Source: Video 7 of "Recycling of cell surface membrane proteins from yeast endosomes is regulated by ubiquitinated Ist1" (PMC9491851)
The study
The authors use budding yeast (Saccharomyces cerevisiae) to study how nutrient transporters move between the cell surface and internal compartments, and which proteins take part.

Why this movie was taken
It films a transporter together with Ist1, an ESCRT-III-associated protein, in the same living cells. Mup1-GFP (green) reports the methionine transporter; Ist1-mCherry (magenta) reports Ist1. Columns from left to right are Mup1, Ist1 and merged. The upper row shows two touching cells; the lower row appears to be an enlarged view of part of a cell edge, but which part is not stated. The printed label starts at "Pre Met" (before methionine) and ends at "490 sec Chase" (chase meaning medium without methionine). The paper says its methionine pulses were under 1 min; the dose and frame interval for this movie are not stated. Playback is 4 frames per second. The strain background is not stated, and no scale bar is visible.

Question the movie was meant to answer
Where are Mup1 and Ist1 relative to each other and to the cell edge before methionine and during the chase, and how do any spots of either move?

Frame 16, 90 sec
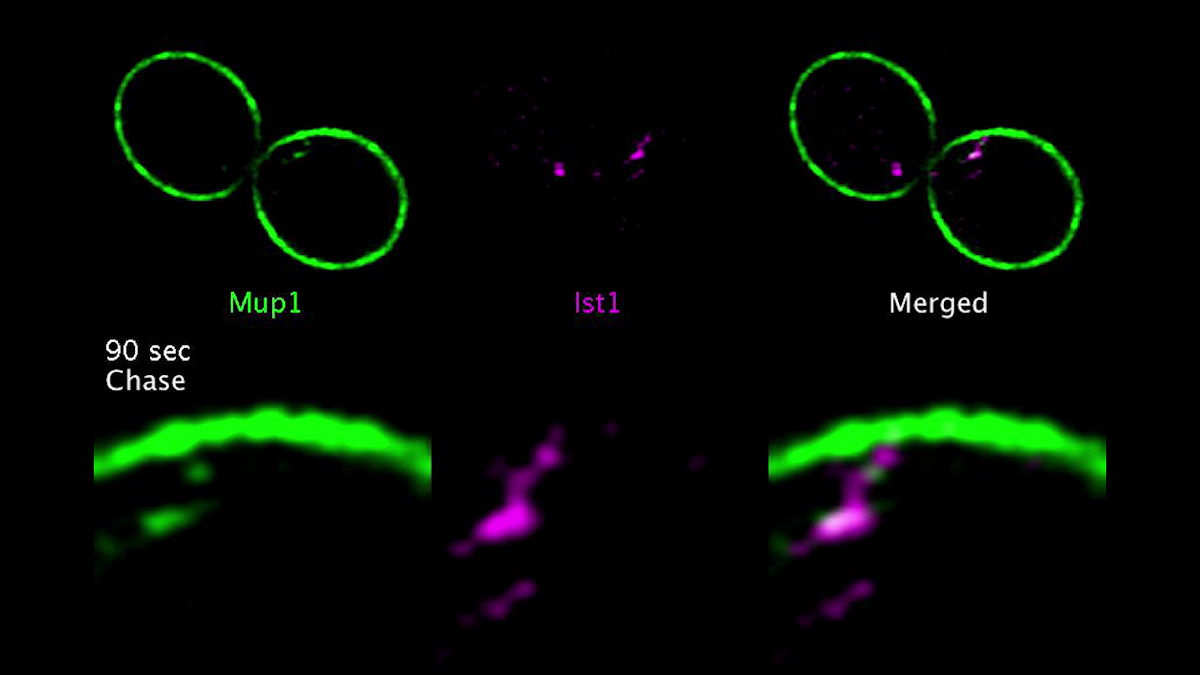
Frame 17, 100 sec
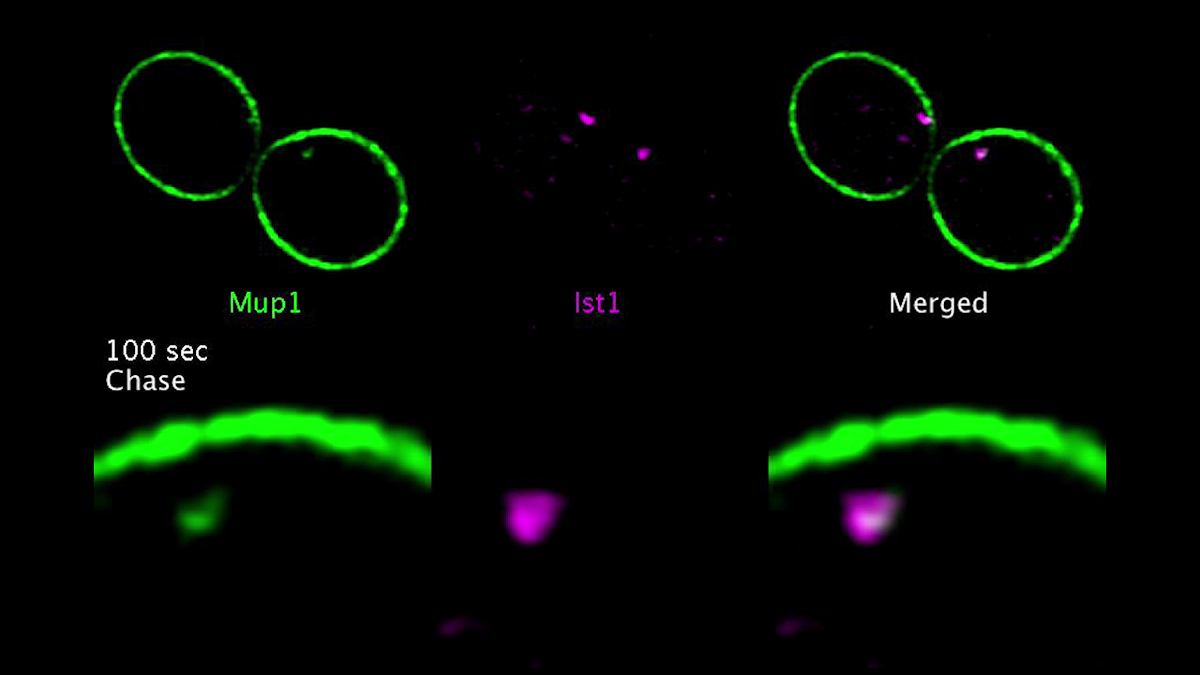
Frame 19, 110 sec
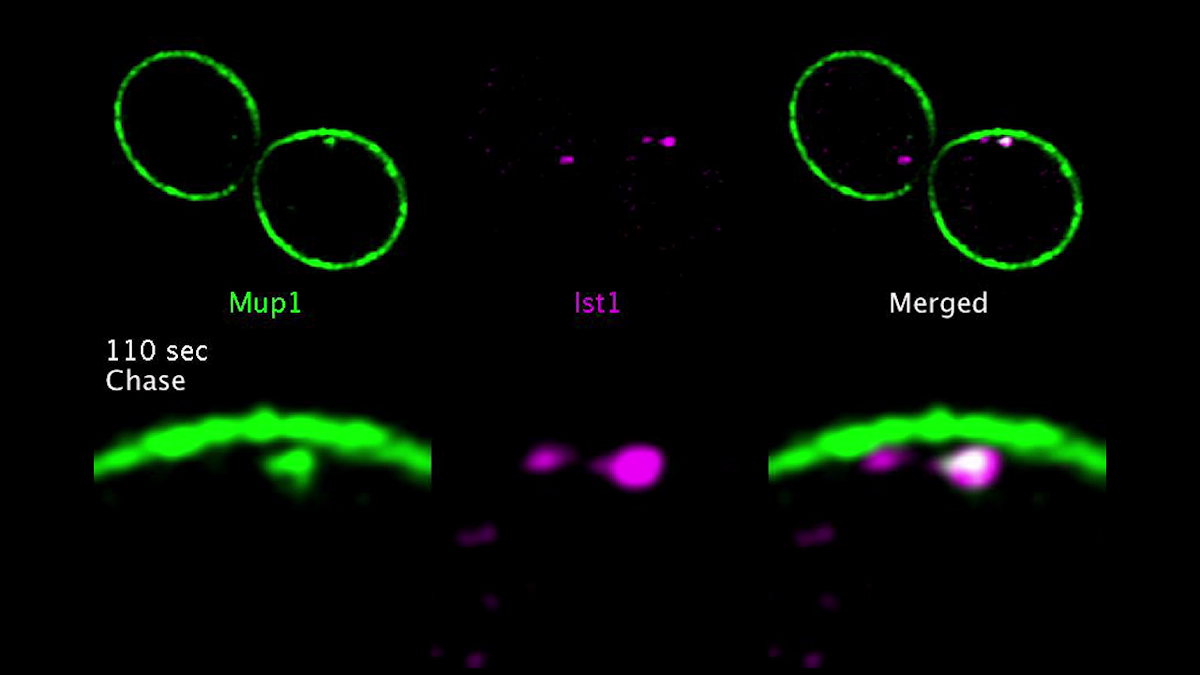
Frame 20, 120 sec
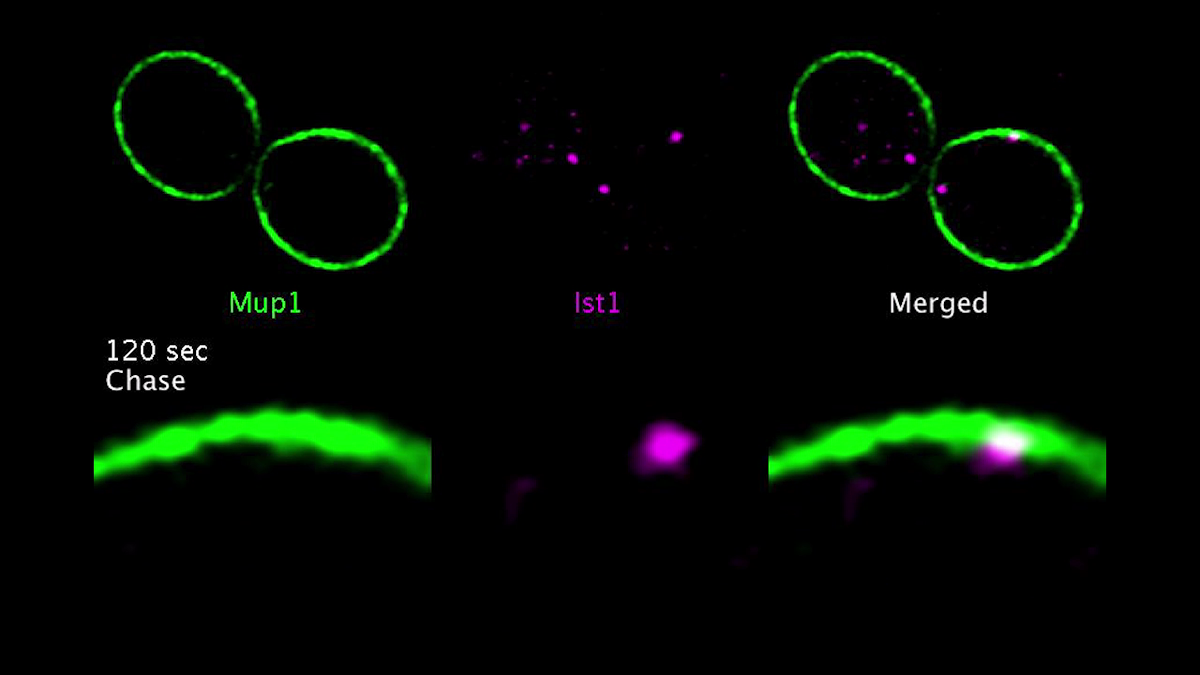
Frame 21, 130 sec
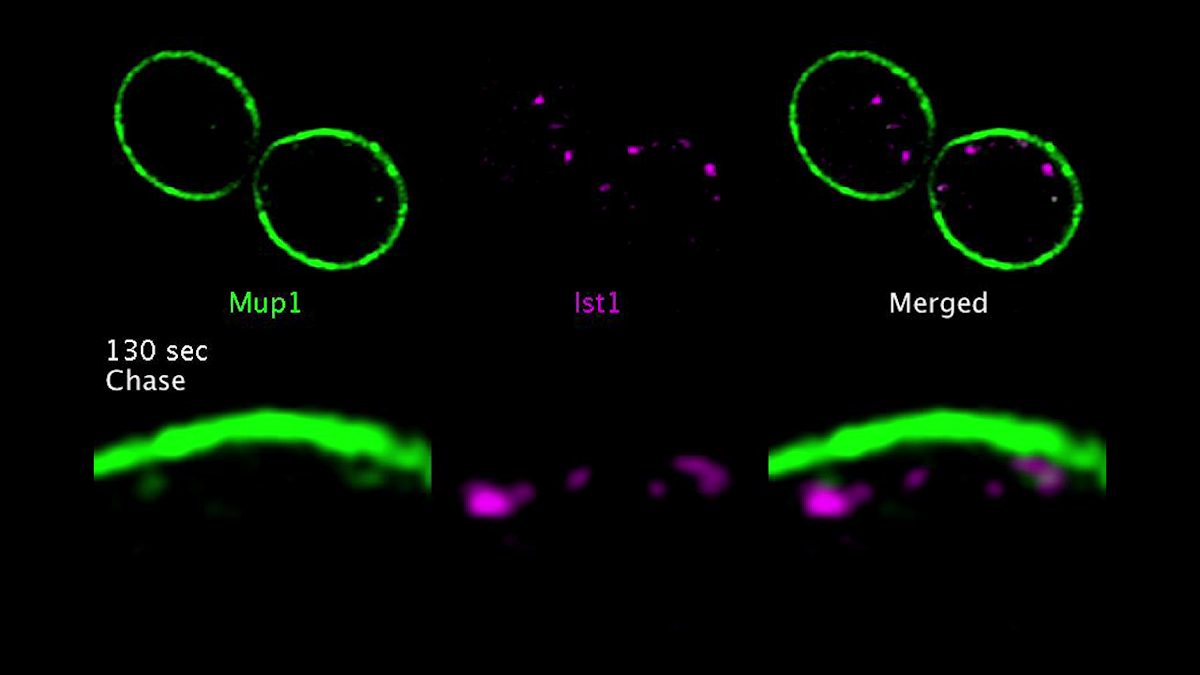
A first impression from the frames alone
A Mup1 spot and a bright Ist1 body appear to reach the plasma membrane together, then both signals leave within about 20 seconds. Seen: a Mup1-Ist1 pair lies clear of the rim at 100 s. At 110 s a brighter Mup1 spot on the rim's inner face overlaps a bright Ist1 body. At 120 s the spot is gone, the rim is locally brighter and Ist1 overlaps it. By 130 s the excess and the bright Ist1 body have gone, leaving a dim Ist1 structure with faint Mup1 near the site. Inference: if this is one endosome, Ist1 stays on it up to the surface and cargo is delivered by brief contact or fusion of the endosome itself, rather than by a small Ist1-free carrier. That is the least expected reading. A passing endosome, or one taking up permease, also fits.

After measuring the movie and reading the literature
Cargo endosome meets cell edge; delivery not shown
In one yeast cell a compartment carrying the methionine transporter and Ist1 appears to come up against the cell edge once and then weaken over some 20 to 40 seconds, and the movie does not show whether it unloads any transporter into the surface membrane.

The question is whether an Ist1-bearing endosome can itself carry Mup1 to the yeast surface and unload by contact. This rests on one event in one cell. The decisive tests, an unclipped rim, faster volumes and a fusion-reporting Mup1, cannot be run on this file.

The encounter is real. At 100 s a Mup1/Ist1 body lies clear of the cell edge. At 110 s a bright Mup1 spot overlapping a bright Ist1 body touches the inner face of the rim, and at 120 s the Ist1 body is centred almost on the rim. The file repeats frames, so this is four images about 10 s apart. The upper row gives a plausible path for one leading Ist1 body from 90 to 120 s, but identity across the gaps is inferred.

The departure is less clean than described. At 130 s the nearest Ist1 is a quarter as strong, but at 140 s an Ist1 body with faint Mup1 lies under the membrane nearby.

Was cargo delivered? The rim core is clipped in every frame, so I measured integrated green across the straightened rim. The isolated spot carries about 533 units at 100 s. Local excess is 576 at 110 s and 704 at 120 s, above the 99th percentile of ordinary windows, then 316, 237 and 214, and baseline by 160 s. At 120 s nearly all of it is on the inner face, about what the body's own Mup1 would give when pressed against the membrane.

Some measurements lean the other way. A narrow stretch of rim stays slightly raised to 170 s, and among six rim contacts by Ist1 three are followed by a rise, this one the largest. The average of the six is no gain (p = 0.68), and this single rise is about one null SD. A small delivery is therefore neither shown nor excluded.

In the companion Mup1-Vps4 movie an ESCRT-marked body recurs at one bud-edge site (26 contacts in 66 images) while Mup1 there rises to saturation. That is one site with a different marker, but it shows that edge contact need not mean unloading.

Best explanation (about 70%): a peripheral endosome rests against the cortex and moves away or out of plane. Contact delivery remains possible (about 9%), as do uptake and an unseen carrier.

The source paper already cites this movie for Mup1/Ist1 foci trafficking toward the plasma membrane, and told reviewers it captured recycling from Ist1-marked endosomes. It neither measures surface gain nor claims endosome fusion in the passages read; its model is Ist1-driven tubules. Searches found no such fusion in yeast.

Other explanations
1. Different endosomes at 100, 110 and 120 s. For: 10 s gaps, a 110 px jump, several Ist1 bodies per frame. Against: one leading bright Ist1 body in the right cell's upper-row list at 90, 100, 110 and 120 s with a plausible path (241,91; 245,93; 270,81; 278,76), intensity 92, 66, 89, 69 (constant entries near y 243 are label text). At least one link wrong: about 25%; overlaps with the best explanation.

2. Delivery by direct contact or fusion of the Ist1 body. For: the discrete spot is gone at 120 s, the rim excess is broad, this event has the largest after-contact rise of 6, and x 250-270 stays raised. Against: the strip total returns to baseline by 160 s, the excess is inner-face only, Ist1 remains nearby. The photoconverted Mup1 patch of Fig. 2E decays slowly over about 50 s, so rapid lateral spread would be surprising. About 9%.

3. Cargo leaves on a small unseen carrier near the surface as the endosome passes. Not testable here. About 8%.

4. The endosome is taking up Mup1. For: the spot is brighter at 110 s; Video 2's rim site gains Mup1. Against: no rim loss measured. About 8%.

5. Display effects: deconvolution, histogram-matching bleach correction, clipping. They explain the white patch and may explain later rim-width changes, but not the discrete 110 s spot. Contributory; the remaining 5% covers such effects alone.

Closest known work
Nearest opened paper: PMC9491851 (source, opened in parts). Same movie; states that Mup1 and Ist1 foci move toward the PM. Left as new: only whether the Ist1 body itself contacts or fuses with the membrane, which is not shown here.

PMC9359993 (opened by keyword): FERARI kiss-and-run between Rab5 or Rab11 carriers and SNX1 sorting endosomes in C. elegans and mammalian cells. Same brief-contact transfer idea, but between endosomes, not with the PM.

PMC11405242 (opened by keyword): review; no passage on Ist1 or Mup1 was returned.

PMC5412567 (abstract only): IST1 and spastin drive endosomal tubule fission at ER contacts, on the donor endosome.

PMC10613218 (abstract only): multivesicular endosomes dock and fuse with the PM via exocyst for exosome secretion; whole-endosome fusion in another context.

Six searches returned no paper showing an Ist1-marked endosome fusing with the yeast PM; open-access titles and abstracts only.

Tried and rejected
Whole-cell unrolled rim from the upper row: the ring fit failed (radius 45-109 px), so those plots were discarded; only the straightened enlarged strip was used.

Step test on 100 px windows: step 3.3 units, 2.1% of 1739 overlapping windows as large (4.1% after normalising). It counts in favour of delivery, but includes the contact frame, uses correlated windows and a site chosen by eye.

Event-aligned test: 6 contacts. During +1.19 (p = 0.115), after -0.76 (p = 0.68). Three of 6 rise afterwards, this event most (+3.05). Power is low, and it cannot exclude a small gain. The excess measure does detect the visible 110 s spot (576, above the 99th percentile), so it can see cargo of that size; it cannot see gain in the clipped core.

The 270 s Mup1 spot near the rim (frame 41) was considered as a second case, but its Ist1 is weak and the rim kymograph shows no later gain.

